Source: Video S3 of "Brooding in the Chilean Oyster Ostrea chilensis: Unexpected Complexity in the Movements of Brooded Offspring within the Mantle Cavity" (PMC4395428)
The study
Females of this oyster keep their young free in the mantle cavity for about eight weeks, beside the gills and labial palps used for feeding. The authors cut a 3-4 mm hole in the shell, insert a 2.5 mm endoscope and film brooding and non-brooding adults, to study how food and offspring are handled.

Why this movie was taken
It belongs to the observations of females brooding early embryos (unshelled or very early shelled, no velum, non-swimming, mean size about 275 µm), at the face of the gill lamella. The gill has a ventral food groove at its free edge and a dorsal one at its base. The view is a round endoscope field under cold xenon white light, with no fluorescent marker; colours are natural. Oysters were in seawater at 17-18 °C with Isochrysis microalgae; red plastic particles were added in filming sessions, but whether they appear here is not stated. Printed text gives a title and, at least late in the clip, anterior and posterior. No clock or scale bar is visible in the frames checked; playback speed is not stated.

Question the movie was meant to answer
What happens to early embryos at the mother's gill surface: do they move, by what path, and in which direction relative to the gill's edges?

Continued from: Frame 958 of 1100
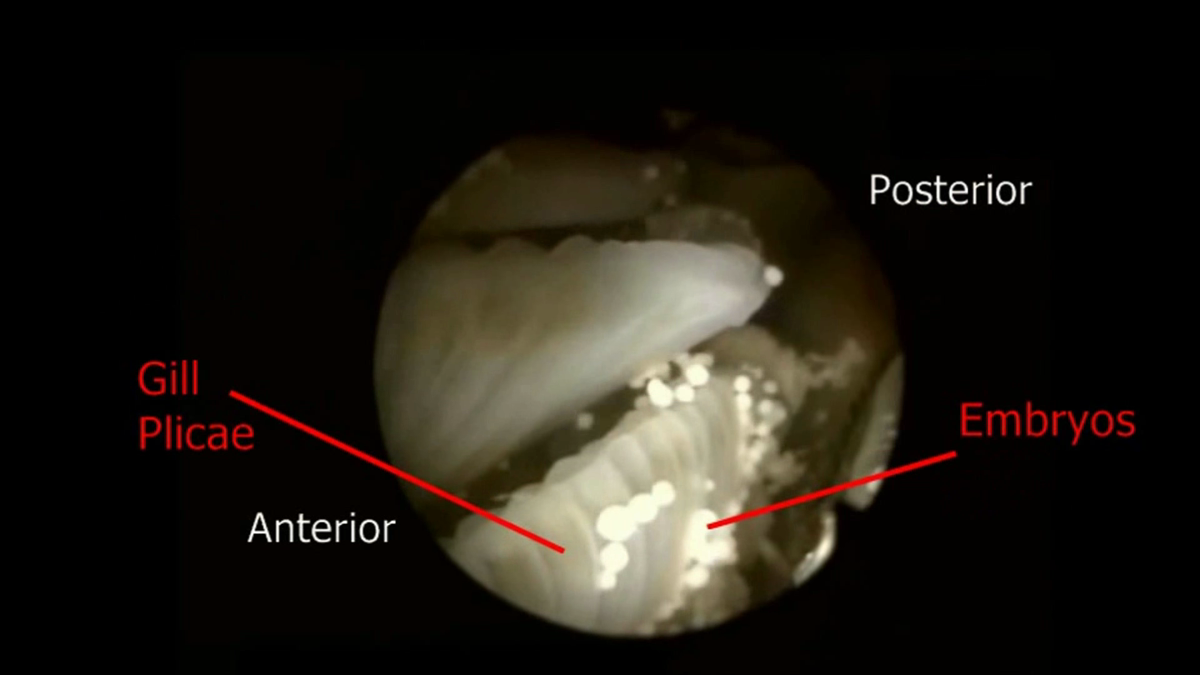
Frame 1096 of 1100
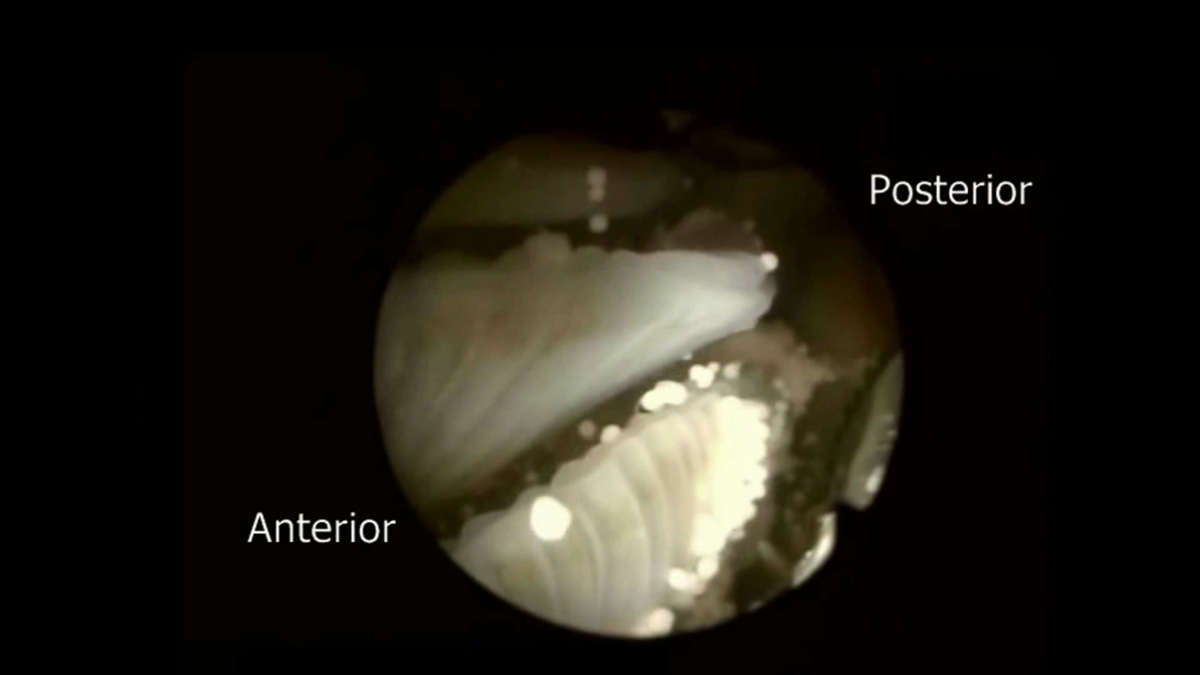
The gill delivers a whole chain of embryos here. The chain bunches together and travels along the plicae to the scalloped margin. There it lingers just outside the edge, edges slightly posteriorly and shrinks to one or two embryos. A large embryo, probably a late arrival from the dorsal side, repeats this climb farther anteriorly and is still just short of the margin. This supports frontal-cilia transport, probably helped by mucus that keeps embryos together.

On the posterior plicae, supply outpaces clearance: the loose stream thickens into a packed mass that spreads toward the margin. Crowding or mucus may slow embryos there.

Beyond the margin, dim, rounded bodies multiply in the gap and later thin out. From about frame 1060 several of them drift steadily anteriorly alongside the groove, at least one for several of its own widths, while the gill hardly moves. They travel past embryos resting against the margin, so a current in the gap probably carries them. On the smoother lamella, new embryos appear along the edge; one moves posteriorly to the tip.

Ventral movement over the gill face is therefore well supported, and anterior movement beside the groove now is too. Carriage inside the groove remains unshown. The forces can only be inferred, since the cilia are not resolved.

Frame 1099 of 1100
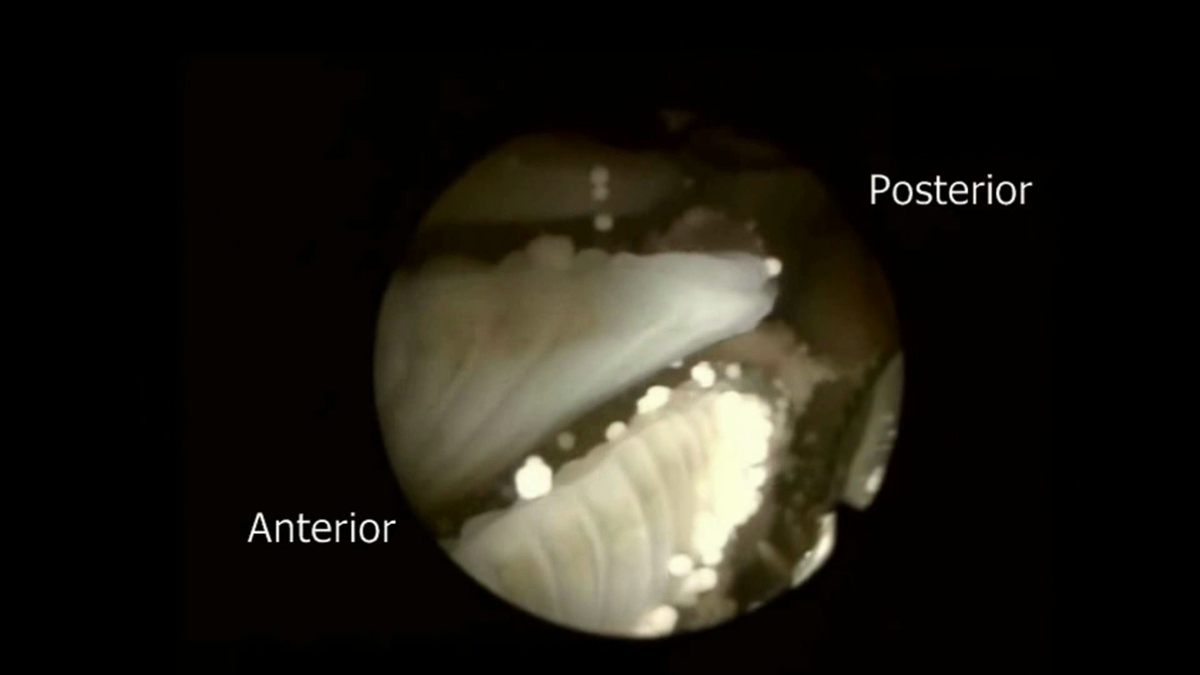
The gill completes the last delivery: the large embryo that was just short of the ventral margin crosses it within three frames and now overlaps the scalloped edge and the gap beyond. Its path is mainly ventral with a smaller anterior step. Frontal cilia probably bring it to the edge, where water flow may take over. A small lobe on its outer side may be a second embryo adhering to it or lying behind.

Farther posteriorly, a dim embryo in the gap moves a little more anteriorly, continuing the drift it has already kept up beside the groove, and the embryos clustered at the margin edge the same way. A single embryo between them, touching the margin, holds its place. The contrast suggests that the drift belongs to water in the gap rather than to the edge itself. The packed posterior mass barely changes, so isolated embryos still travel faster than crowded ones. Entry into the groove remains unresolved as the clip ends.

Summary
The mother's gill is a ciliated feeding surface that also moves her brood. Early embryos cannot swim, so she must supply the motion: probably frontal cilia along the plicae, helped by water flow and mucus. None of these is resolved here. At the first site (frames 1-682), at least ten single embryos and a three-lobed cluster cross the scalloped ventral margin, the first by about frame 21, and nearly all then drop out of sight behind it. One embryo instead moves dorsally and sinks at the gill base (371-423), while one anterior embryo stays lodged throughout. At the second site (685-817), embryos pass over the groove from outside and drift away above the gill face, and others crowd along the groove's anterior outer edge. At the third site (820-1099), about six singles, a chain and a final large embryo climb the plicae and reach or cross the margin, and a packed mass builds posteriorly. Embryos in the gap drift anteriorly, while those on the neighbouring lamella's edge shift posteriorly. The system therefore delivers embryos ventrally over the gill face, but some travel the other way.

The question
The movie answers most of this. Embryos do move, and their main direction over the gill face is ventral, to the free edge and past it. At the first site the path is usually bent: anterior across the plicae, then ventral along them (283-601). At the third it runs mostly along the plicae (820-1099). The clearest cases are the first embryo (1-35), the two singles at 307-347, the cluster by 421 and the large embryo at 1096-1099. Beyond the edge, embryos at the first site disappear behind the margin, and at the third some drift anteriorly beside the groove (821-869, 1060-1099). No embryo is clearly seen inside the ventral groove, so carriage within it is not shown. One embryo is followed to the gill base, but the dorsal groove itself is not resolved.

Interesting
1. The brood may circulate over the gill instead of moving one way. One embryo sinks at the gill base (371-423) and several drift off the groove over the gill face (685-817), while others climb ventrally. In a companion clip of the same study the authors label such a loop: falling to the dorsal groove, re-attaching and moving ventrally. Quite sure of both directions, less that they join here. Test: track individually dyed embryos and neutral beads of similar size.

2. Neighbouring embryos travel differently. At the start two touch, one leaves over the margin within about 20 frames, and the other stays put through 682; the posterior mass also clears slowly (by 1096-1099). Local adhesion or crowding may limit transport. Quite sure of the lodging, less of the mechanism. Test: map speed against embryo density, and stain mucus.

3. Neighbouring gill edges move embryos in opposite directions: anteriorly beside the plicate margin, posteriorly along the other lamella's edge (820-1099). Another companion clip labels posterior movement as a female counter-current, which could explain the second. Sure of the directions, unsure of the cause. Test: film fine tracer particles at both edges at the same time.

